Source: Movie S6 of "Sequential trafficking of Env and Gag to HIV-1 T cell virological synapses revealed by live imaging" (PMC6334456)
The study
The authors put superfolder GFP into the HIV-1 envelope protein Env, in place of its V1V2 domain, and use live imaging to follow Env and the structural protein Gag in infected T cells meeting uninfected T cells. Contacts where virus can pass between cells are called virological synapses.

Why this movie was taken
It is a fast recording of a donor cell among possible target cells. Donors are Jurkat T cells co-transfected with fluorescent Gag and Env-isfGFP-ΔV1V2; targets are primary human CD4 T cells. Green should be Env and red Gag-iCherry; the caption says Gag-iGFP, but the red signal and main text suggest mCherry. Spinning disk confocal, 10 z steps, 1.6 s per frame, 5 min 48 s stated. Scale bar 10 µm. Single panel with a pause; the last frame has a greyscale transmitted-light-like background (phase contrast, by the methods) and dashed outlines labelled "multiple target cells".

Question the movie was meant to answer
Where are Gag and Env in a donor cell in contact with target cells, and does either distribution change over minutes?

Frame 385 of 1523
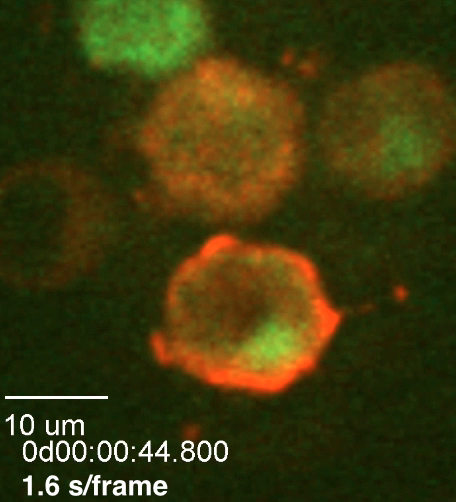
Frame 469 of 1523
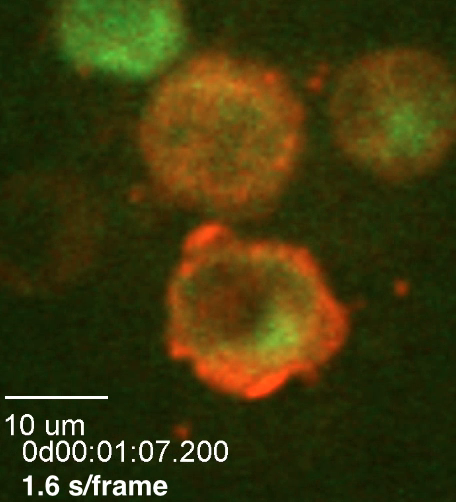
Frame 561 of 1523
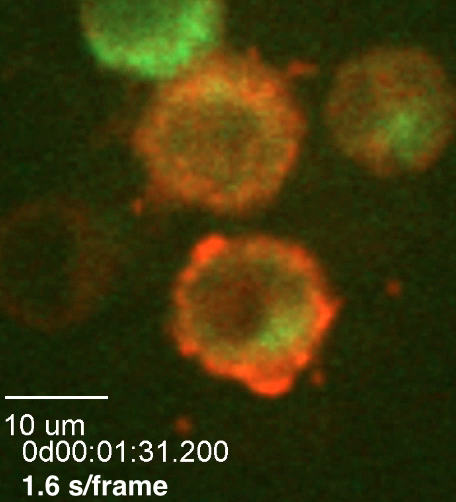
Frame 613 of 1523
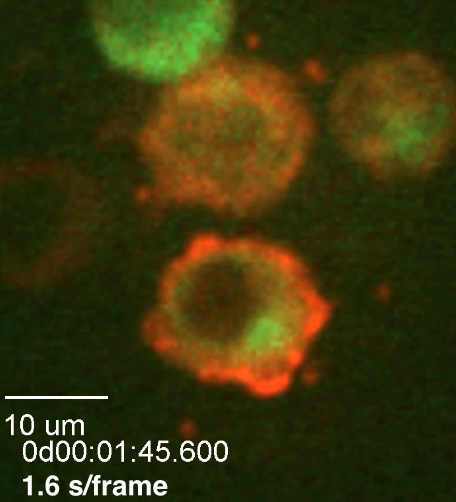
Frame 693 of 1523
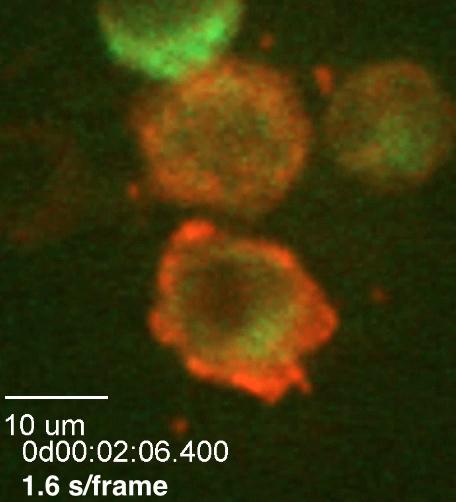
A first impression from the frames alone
Donor protrusions recur about once a minute, in a loosely repeating order. Seen: the side opposite the Env pool pushes out Gag-bearing lobes at about 0:43, 1:45, 2:48 and 3:44. The upper button lifts at about 1:07, 2:04 and 2:56. The pool-side flank swells at about 0:56, 2:03 and 2:40. Most intervals are 50-65 s. In two cycles the order is opposite side, then pool-side flank, then upper button; the third is less clean. The notes describe each burst separately, not a rhythm. Inference: a cortical contractility oscillator or a bleb travelling round the cell could repeatedly present Gag-bearing membrane to surrounding targets. Three to four cycles in one cell, picked by eye from sampled frames, are weak evidence of periodicity.

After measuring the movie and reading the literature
One HIV-making T cell pulses about every minute
In this four-minute movie one T cell making HIV Gag protein swells and pushes out bulges at fixed places about every 50-55 seconds, while its three neighbours and one comparable cell in another movie do not; the order of the bulges drifts, and rocking of the cell through the viewed plane is not ruled out.

This rests on one cell, and the tests that would give its cause cannot be run here: there is no actin or myosin marker, inhibitor, Gag-negative cell or full z stack. A check made for this report also went partly against a simple contraction reading. The Env pool brightens and the nucleus darkens 11 s before the outline is largest, at the same period. Rocking or flattening of the donor through the viewed plane therefore remains a serious rival.

The pulse itself is there. I traced the donor in about 147 time points. Its area in the displayed plane peaks at 18, 67, 122, 178 and 224 s: four intervals, mean 51.6 s, 8.5% variation. The area rhythm beats smooth random noise (p about 0.01), but single flanks are borderline (p 0.04-0.10). The donor has 68-69% of its area power in the 45-65 s band. None of three neighbours does (2-15%), although two are cut by the image edge, and the upper one has a slow change near 102 s. Debris does not follow the donor.

Close up, the left lobe at about 0:37 is a bright Gag cap lifted over a dimmer neck, then drawn back. Lobes return to nearly the same places. The order left, flank, button holds in three of four cycles, but the left-to-button lag shrinks from 32 to 16 to 6 s and the last cycle starts with the flank. So there is no fixed phase order, and no sign of one bleb circling the cell. A two-lobed clockwise turn appears from about 48 s (p about 0.005), but I chose that test after looking and the early movie turns the other way.

Ordinary cortical contractility is my best account, about even odds, and it is inferred. Nothing tests whether Gag, Env or target cells drive the pulse, or whether it helps transfer.

It does not repeat in three movies, only one of which is a good test: the S7 donor is much stiller, and a 2% rhythm added to it would have been seen. The paper presents this movie as several Gag buttons with little Env, and Figs 3, 6 and 7 and the supplement text show no pulsing. The nearest paper I opened describes slower contraction waves in mouse blastomeres (PMC8982894). What is left as new is the setting alone. I score it as a modest example of known cell behaviour.

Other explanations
1. Donor rocking or flattening through the displayed plane, about 30%. For: pool and nucleus signals share the period and lead area by 11 s; in-plane Gag follows area, r = 0.93; ten z steps, displayed plane unexplained. Against: lobes extend 1-2 um sideways with dim necks. It may coexist with contractility. Test: full z stack, not available.
2. Irregular blebbing read as rhythm, about 10%. For: 4 intervals, sectors p 0.04-0.10. Against: area p about 0.01.
3. Travelling contraction wave, about 8%. For: m=2 clockwise asymmetry. Against: fixed sites, drifting lags, opposite turn before 48 s, weak first half, post hoc choice. A single circling bleb (m=1) is not supported (0.5 v 1.2).
4. Stage, shared focus, splice or bleaching artefact, about 2%: debris and 0 of 3 neighbours follow; the block at frame 877 lies outside the donor.
5. Pulling by targets, or a Gag/Env-specific effect: cannot be tested; targets are unlabelled in the moving frames.

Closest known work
Nearest opened: PMC8982894 (passages): periodic cortical waves of contraction travelling round mouse blastomeres, about 100-150 s in its Latrunculin test; it cites pulses of 60-200 s. Same: a single cell deforming periodically, possibly travelling. Differs: embryo cells, slower, actin perturbed. Left as new: only the setting, one Gag-expressing T cell at 50-55 s.
PMC7028084 (passages): blebbing in primary T cells with reduced Arp2/3; passages found gave no rhythm; no HIV.
PMC2705188 (passages): contractility; its references list Paluch 2005 (shape oscillations in cells and fragments) and Pletjushkina 2001 (cortical oscillations after microtubule loss), neither opened; Paluch not found by search.
Recalled, not opened: Bornens 1989, periodic cortical activity in lymphoblasts, probably closer; not found.
PMC2965768 (abstract only): Gag at uropods joining synapses; no rhythm in abstract.
One search on HIV polysynapses and protrusions found no such rhythm.

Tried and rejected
Single travelling bleb: m=1 power small. Fixed phase order: lags shrink, then reverse. Stage or shared focus rhythm: 0 of 3 neighbours and no debris rhythm. First segmentation merged donor and upper cell; replaced (a check gave no output). Thresholds 115 and 135 unusable. AR(1) surrogates gave very small p but also flagged the neighbour's 102 s change; smooth-noise surrogates used instead. No repeat in S7, S3 or S4.

